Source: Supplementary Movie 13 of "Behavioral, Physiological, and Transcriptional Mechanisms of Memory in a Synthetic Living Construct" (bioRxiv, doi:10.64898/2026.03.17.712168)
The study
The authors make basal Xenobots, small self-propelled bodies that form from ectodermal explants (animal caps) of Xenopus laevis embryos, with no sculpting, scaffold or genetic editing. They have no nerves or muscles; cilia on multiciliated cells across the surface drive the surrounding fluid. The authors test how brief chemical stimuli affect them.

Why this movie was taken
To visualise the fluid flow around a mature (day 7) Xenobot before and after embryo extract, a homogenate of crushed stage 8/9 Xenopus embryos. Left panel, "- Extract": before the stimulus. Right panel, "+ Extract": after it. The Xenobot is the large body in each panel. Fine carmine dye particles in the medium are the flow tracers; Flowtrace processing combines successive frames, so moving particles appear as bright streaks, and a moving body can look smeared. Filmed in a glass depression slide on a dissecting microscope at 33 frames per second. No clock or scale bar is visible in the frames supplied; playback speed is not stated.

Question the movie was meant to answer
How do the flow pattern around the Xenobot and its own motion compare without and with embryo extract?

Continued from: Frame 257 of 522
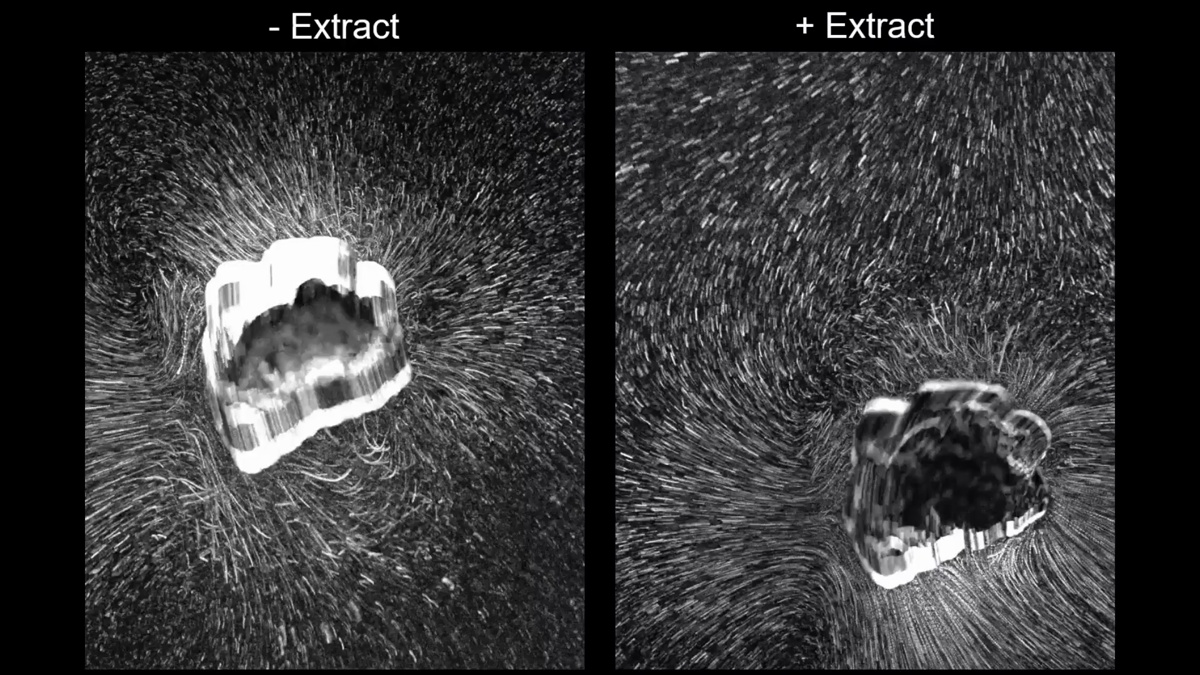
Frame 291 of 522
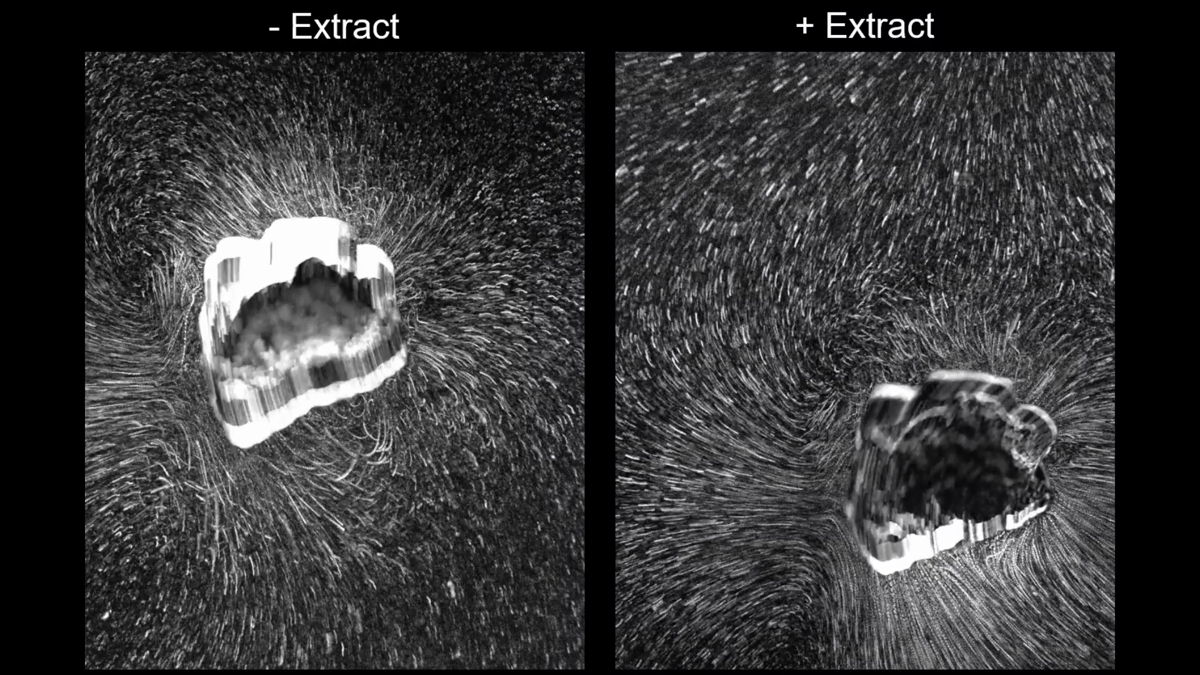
This stretch replays the opening, so it gives no independent evidence of a lasting response, but it does show that the Xenobot's thrust is unbalanced from the start in both conditions. Before extract, the stream-side corner of the flat edge advances about one and a half times as far as the opposite corner, turning the body by about 3 degrees while it moves forward a little over a tenth of its width. After extract, it turns 3 to 4 degrees over roughly half that distance, the stream-side corner moving about three times as far as the other. The turning rate is only slightly higher after extract; the larger difference is that the body travels less, and more obliquely, for that turn.

The circulation also shares a layout. Before extract there is already a flank swirl, with curved tracks behind the slower corner, so these eddies probably reflect fixed ciliary patches and body shape. After extract, the ordered flank stream and rear fan reach farther, consistent with stronger pumping, although beat frequency remains unresolved.

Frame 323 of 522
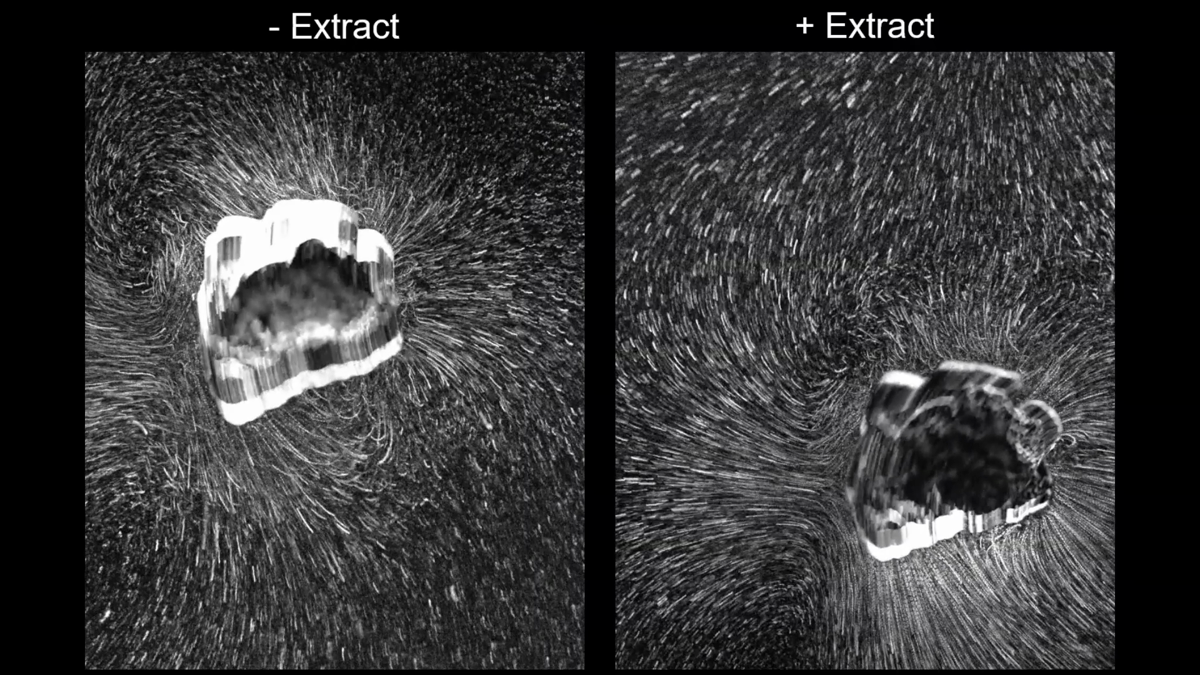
The Xenobot is still repeating the opening run, so this is the same behaviour measured again rather than a later response, and its ciliary thrust stays continuous in both conditions. Before extract, the body advances about a tenth of its width and turns 2 to 3 degrees, its stream-side corner gaining on the other. After extract, the stream-side corner advances about three times as far as the other, and the body pivots by 3 to 4 degrees over roughly half the distance. The difference between conditions is the same as in the previous stretch, as expected if both thrust and torque are constant.

Before extract, the flank swirl and the curls behind the slower corner persist, consistent with fixed ciliated patches, though the curls are dimming. After extract, the flank stream and rear fan remain long and ordered, while a small bright tangle begins at the flat edge near the slower corner, probably carmine collecting where streams meet or in mucus. Stronger pumping with poorly balanced thrust remains plausible, but beat frequency is not visible.

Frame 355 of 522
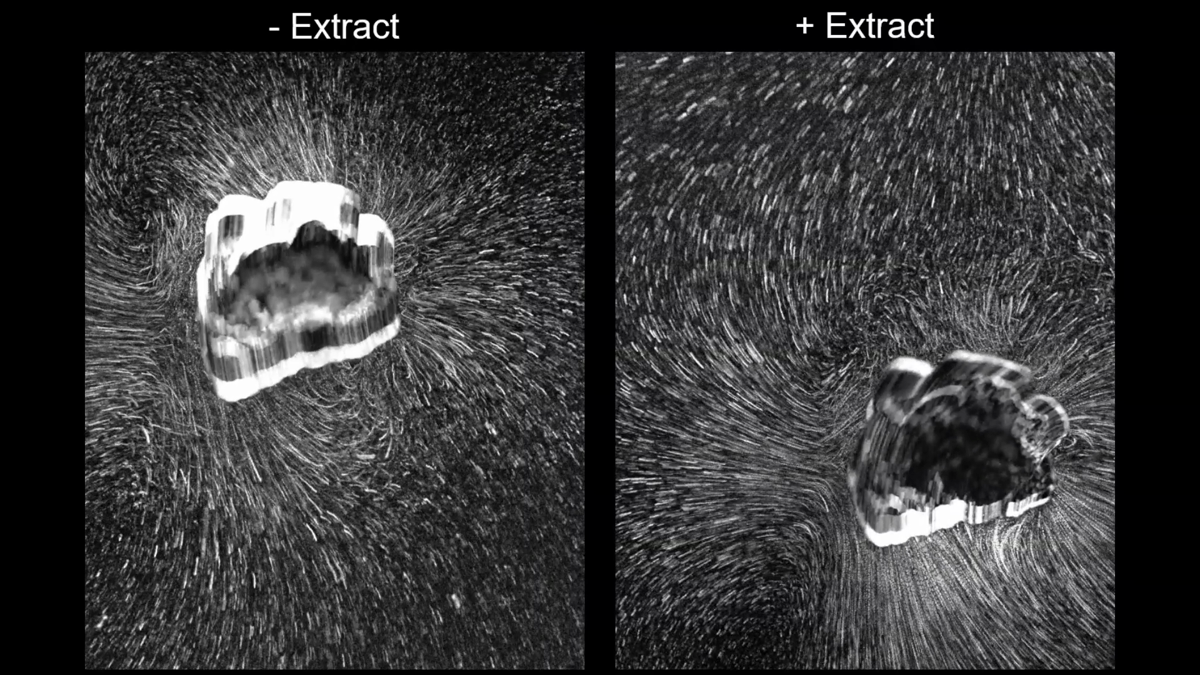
The Xenobot keeps its ciliary thrust continuous in this replay of the opening run, and the clearest event is at its surface after extract. The small tangle at the flat edge, near the slower corner, is drawn out about midway through into bright hooked tracks reaching into the rear fan. This is the event I noted at frame 101, not a recurrence. Because it begins against the epithelium and then extends rearward, carmine held in mucus and pulled off by the ciliary stream is now a likelier start than a free eddy, although converging streams could have gathered it there. Xenopus skin does secrete a gel-forming mucin [PMC11514049], but no mucus is visible here. The surrounding fan stays straight, so nothing suggests those cilia changed their beat.

Before extract, the body advances about a tenth of its width and its stream-side corner outpaces the other, turning it by 2 to 3 degrees. After extract, it turns 3 to 4 degrees while advancing roughly half as far and moving sideways by a similar amount, so the turn is somewhat faster as well as tighter.

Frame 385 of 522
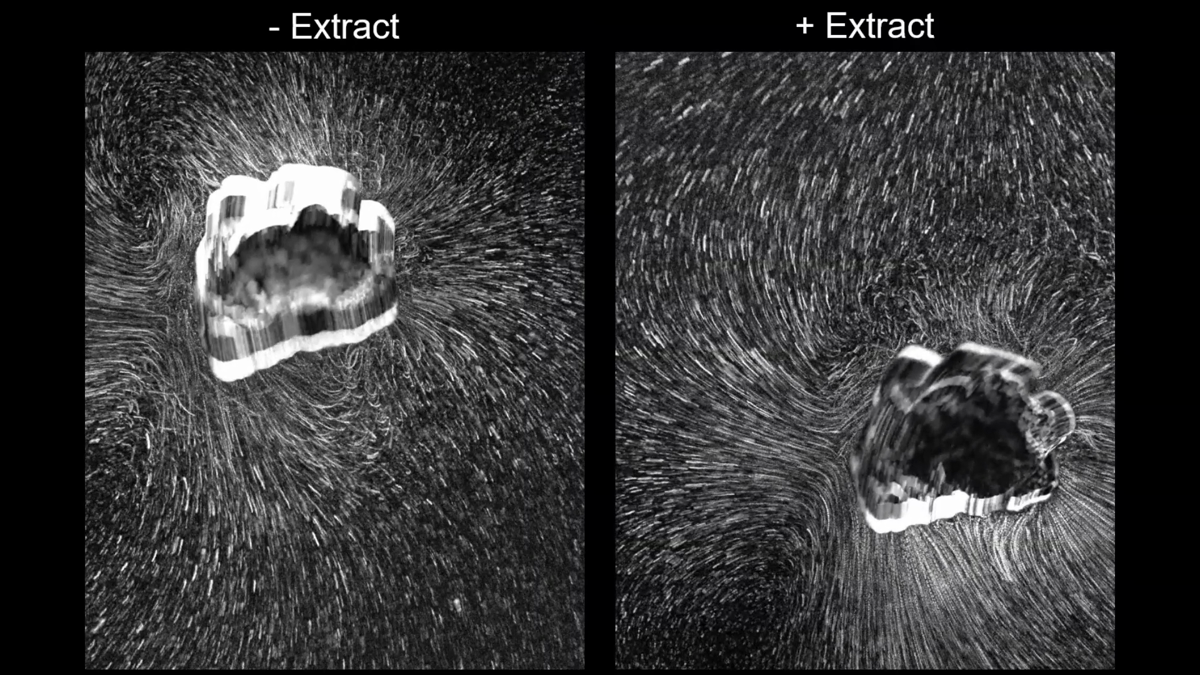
The Xenobot's ciliary output stays continuous through this replay of the opening run, and what moves on is the material behind it after extract. The bright hooks near the slower corner lose some of their curl and stretch farther into the rear fan, as expected if rearward ciliary flow is drawing out carmine, perhaps held in mucus. A fixed eddy would more likely have kept their curl.

Before extract, the body advances a little under a tenth of its width and the stream-side corner gains on the other, turning it by about 2 degrees. After extract, it travels a little over half as far and turns about 3 degrees, the slower corner moving about a third as far as the stream-side one. The turn is slightly faster after extract and comes with much less forward progress. The stream flank has converging tracks and a swirl in both conditions. After extract they reach farther, consistent with stronger pumping by the same ciliated regions, though beat rate is unresolved.

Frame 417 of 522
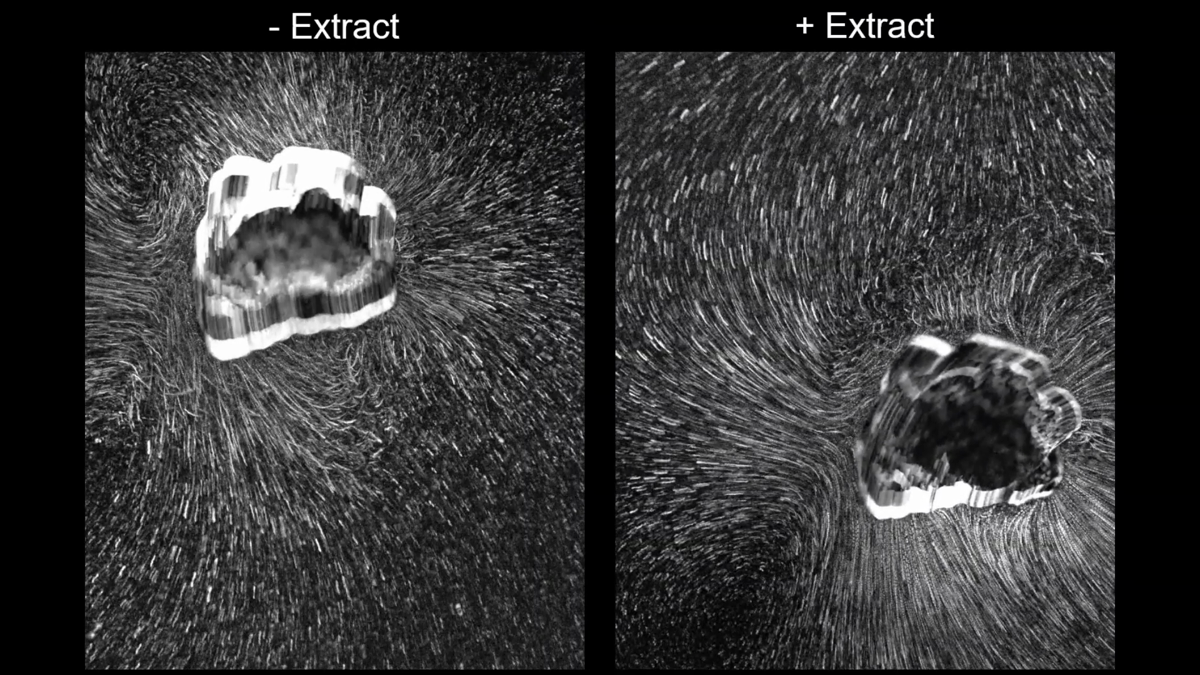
The Xenobot's cilia keep driving the same circulation in this replay of the opening run, while the material behind it after extract is spread out. The tight hooks near the slower corner relax into finer curved tracks that still stand out from the straight fan beside them. The ciliary stream has probably drawn the carmine out, perhaps in mucus, and nothing suggests those cilia stopped and restarted.

Before extract the body advances about a tenth of its width and turns 2 to 3 degrees. After extract it travels a little over half as far, turns about 3 degrees and moves sideways as much as forward, so it again makes a slightly larger turn for less progress.

Before extract, two swirls flank the tracks converging on the stream side, one beside the lobes and one toward the rear. Ciliated patches pushing fluid in opposing directions could produce this pair, and their thrusts would partly cancel. After extract the rearward branch looks longer and more ordered, yet the body is slower, so flow reach and propulsion are not tightly coupled here; drag on the glass could contribute.

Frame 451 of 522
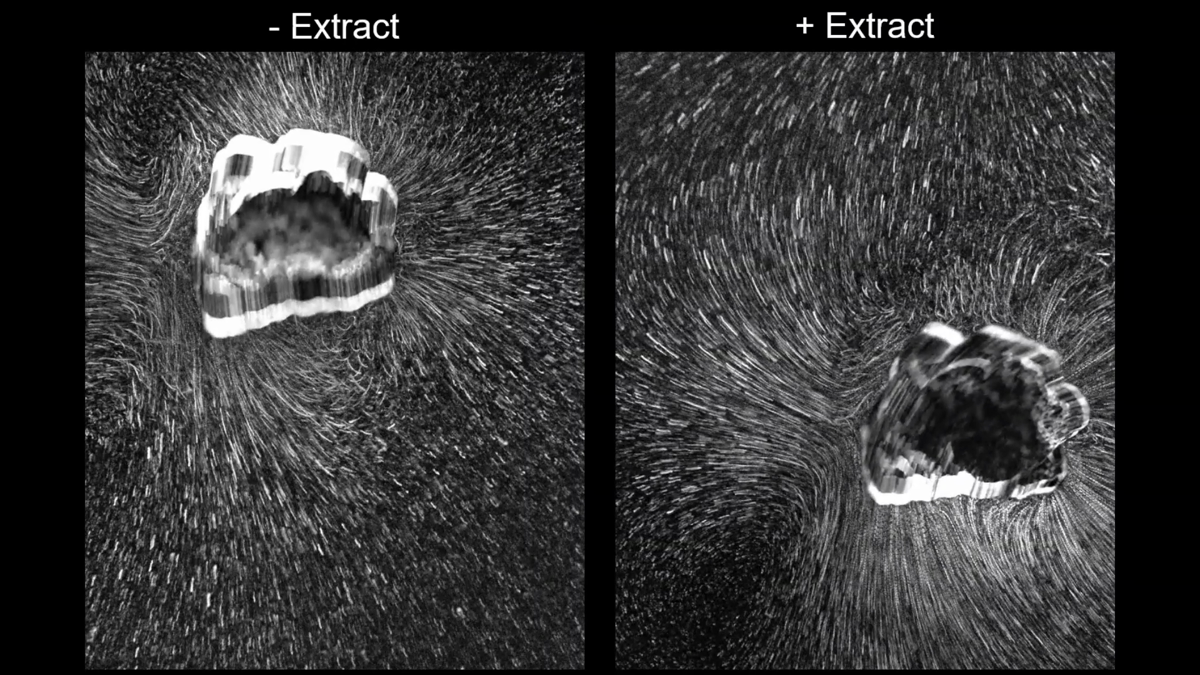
The Xenobot's cilia keep pumping without a visible pause in this replay of the opening run, and its curved paths are unchanged. After extract, the stream-side corner moves about three times as far as the opposite one, and the body pivots by 3 to 4 degrees while moving away from the stream about as much as forward. Before extract both corners advance, the body by around a tenth of its width, with nearly 3 degrees of turn. The post-extract turn is thus modestly faster, as in every earlier stretch, most likely through unequal flank drive, though glass drag could add to it.

Before extract, the swirl beside the lobes becomes more sharply curved as the body advances, so ciliated patches probably still recirculate fluid there. After extract, curved tracks remain near the slower corner while the rest of the rear fan stays straight. Their persistence, the same stretch of the run seen up to frame 197, suggests that carmine, possibly in mucus, keeps gathering there.

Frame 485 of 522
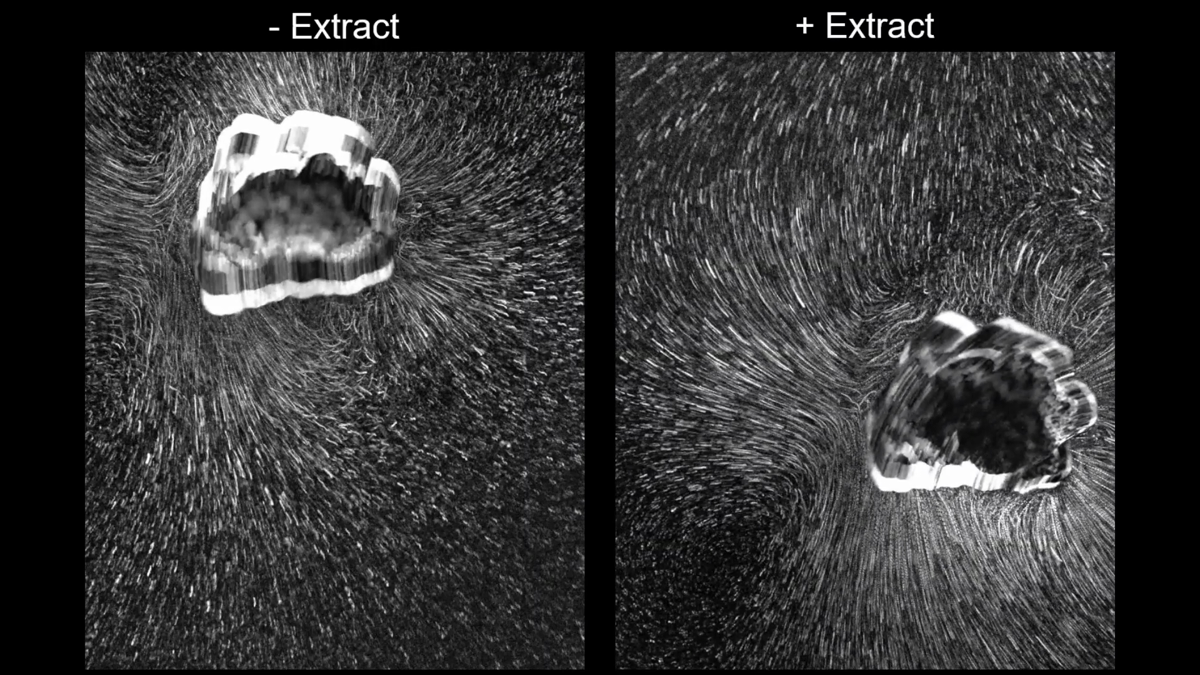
The Xenobot's cilia pump steadily through this replay, and the two conditions differ more in forward progress than in turning. Before extract the body advances about a tenth of its width and turns 2 to 3 degrees, its stream-side corner leading. After extract it turns 3 to 4 degrees while advancing less than half as far, and shifts away from the flank stream as far as it moves forward. Part of the thrust therefore probably acts sideways, fixed to the body rather than to the dish, because this oblique course has turned with the body from the start.

After extract, curved tracks strengthen behind the slower corner while the rest of the rear fan stays straight, the build-up first seen near frame 233. Tracks ahead of the lobes also curve more sharply beside the flank stream. Ciliary streams of different direction probably meet at both places, and carmine, perhaps in mucus, may be gathering behind the slower corner.

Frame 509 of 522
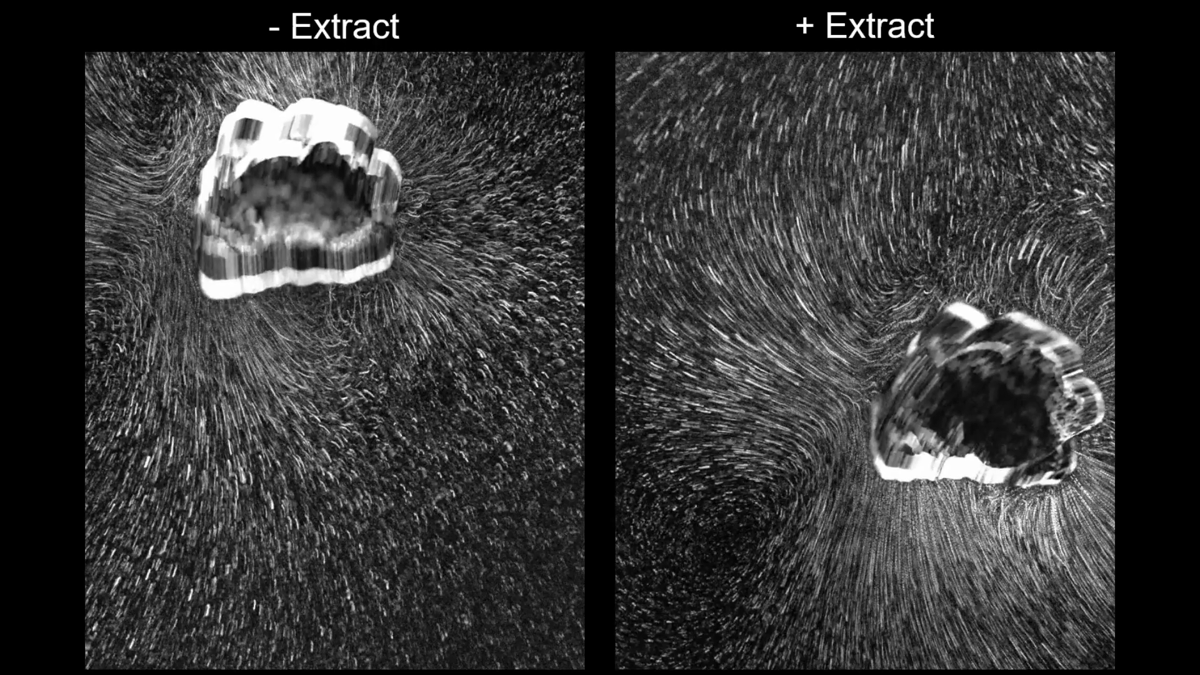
The Xenobot's cilia keep up the same unbalanced thrust to the end of this replay. Before extract the stream-side corner advances nearly twice as far as the other, turning the body about 2 degrees. After extract the body turns 2 to 3 degrees, its stream-side corner moving nearly three times as far as the other, and it moves sideways about as far as forward.

Before extract, the distant carmine tracks beside the slower flank bend together into small hooks, repeating the event at frame 255, while faster tracks close to the ciliated surface stay smooth. A slight shift of the medium would show most where flow is slow, so this probably says little about beating.

After extract, the hooks behind the slower corner extend farther rearward and the curl ahead of the lobes persists. Local ciliary streams probably still converge there, with carmine perhaps held in mucus. Overall, extract goes with longer-reaching, more ordered flow but less forward travel; stronger pumping is plausible, though beat frequency remains unseen.

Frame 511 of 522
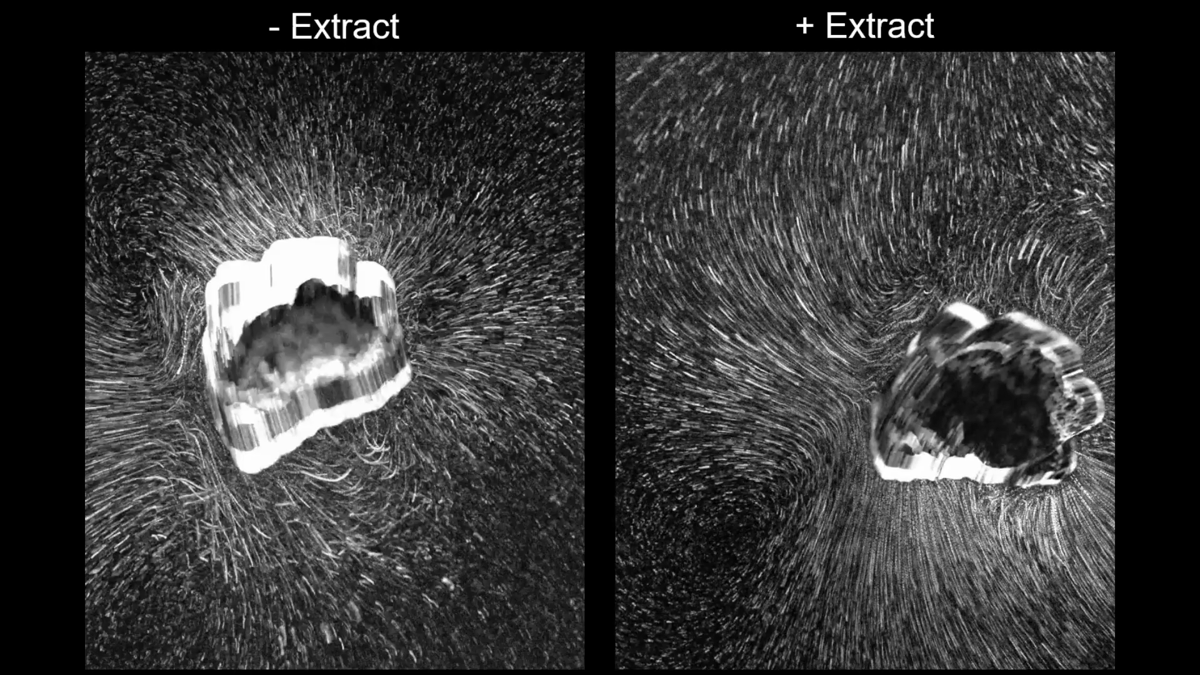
The Xenobot did not swim back: the recording before extract restarts in one frame step, its body and all the carmine tracks changing together, while the one after extract still shows its final state. No ciliary response is involved.

The jump compares the start and end of the run before extract. The stream-side corner of the flat edge advances nearly a body width and the opposite corner about six tenths of one, turning the body by about 20 degrees. Unequal flank drive is therefore probably part of this body's own ciliary layout, present without extract.

Before extract, bright hooks behind the slower corner at the start are much fainter by the end, while rearward tracks near the stream-side corner become finer and more aligned. Similar hooks form there after extract, so they are not specific to it; streams probably meet there, sometimes gathering carmine, perhaps in mucus.

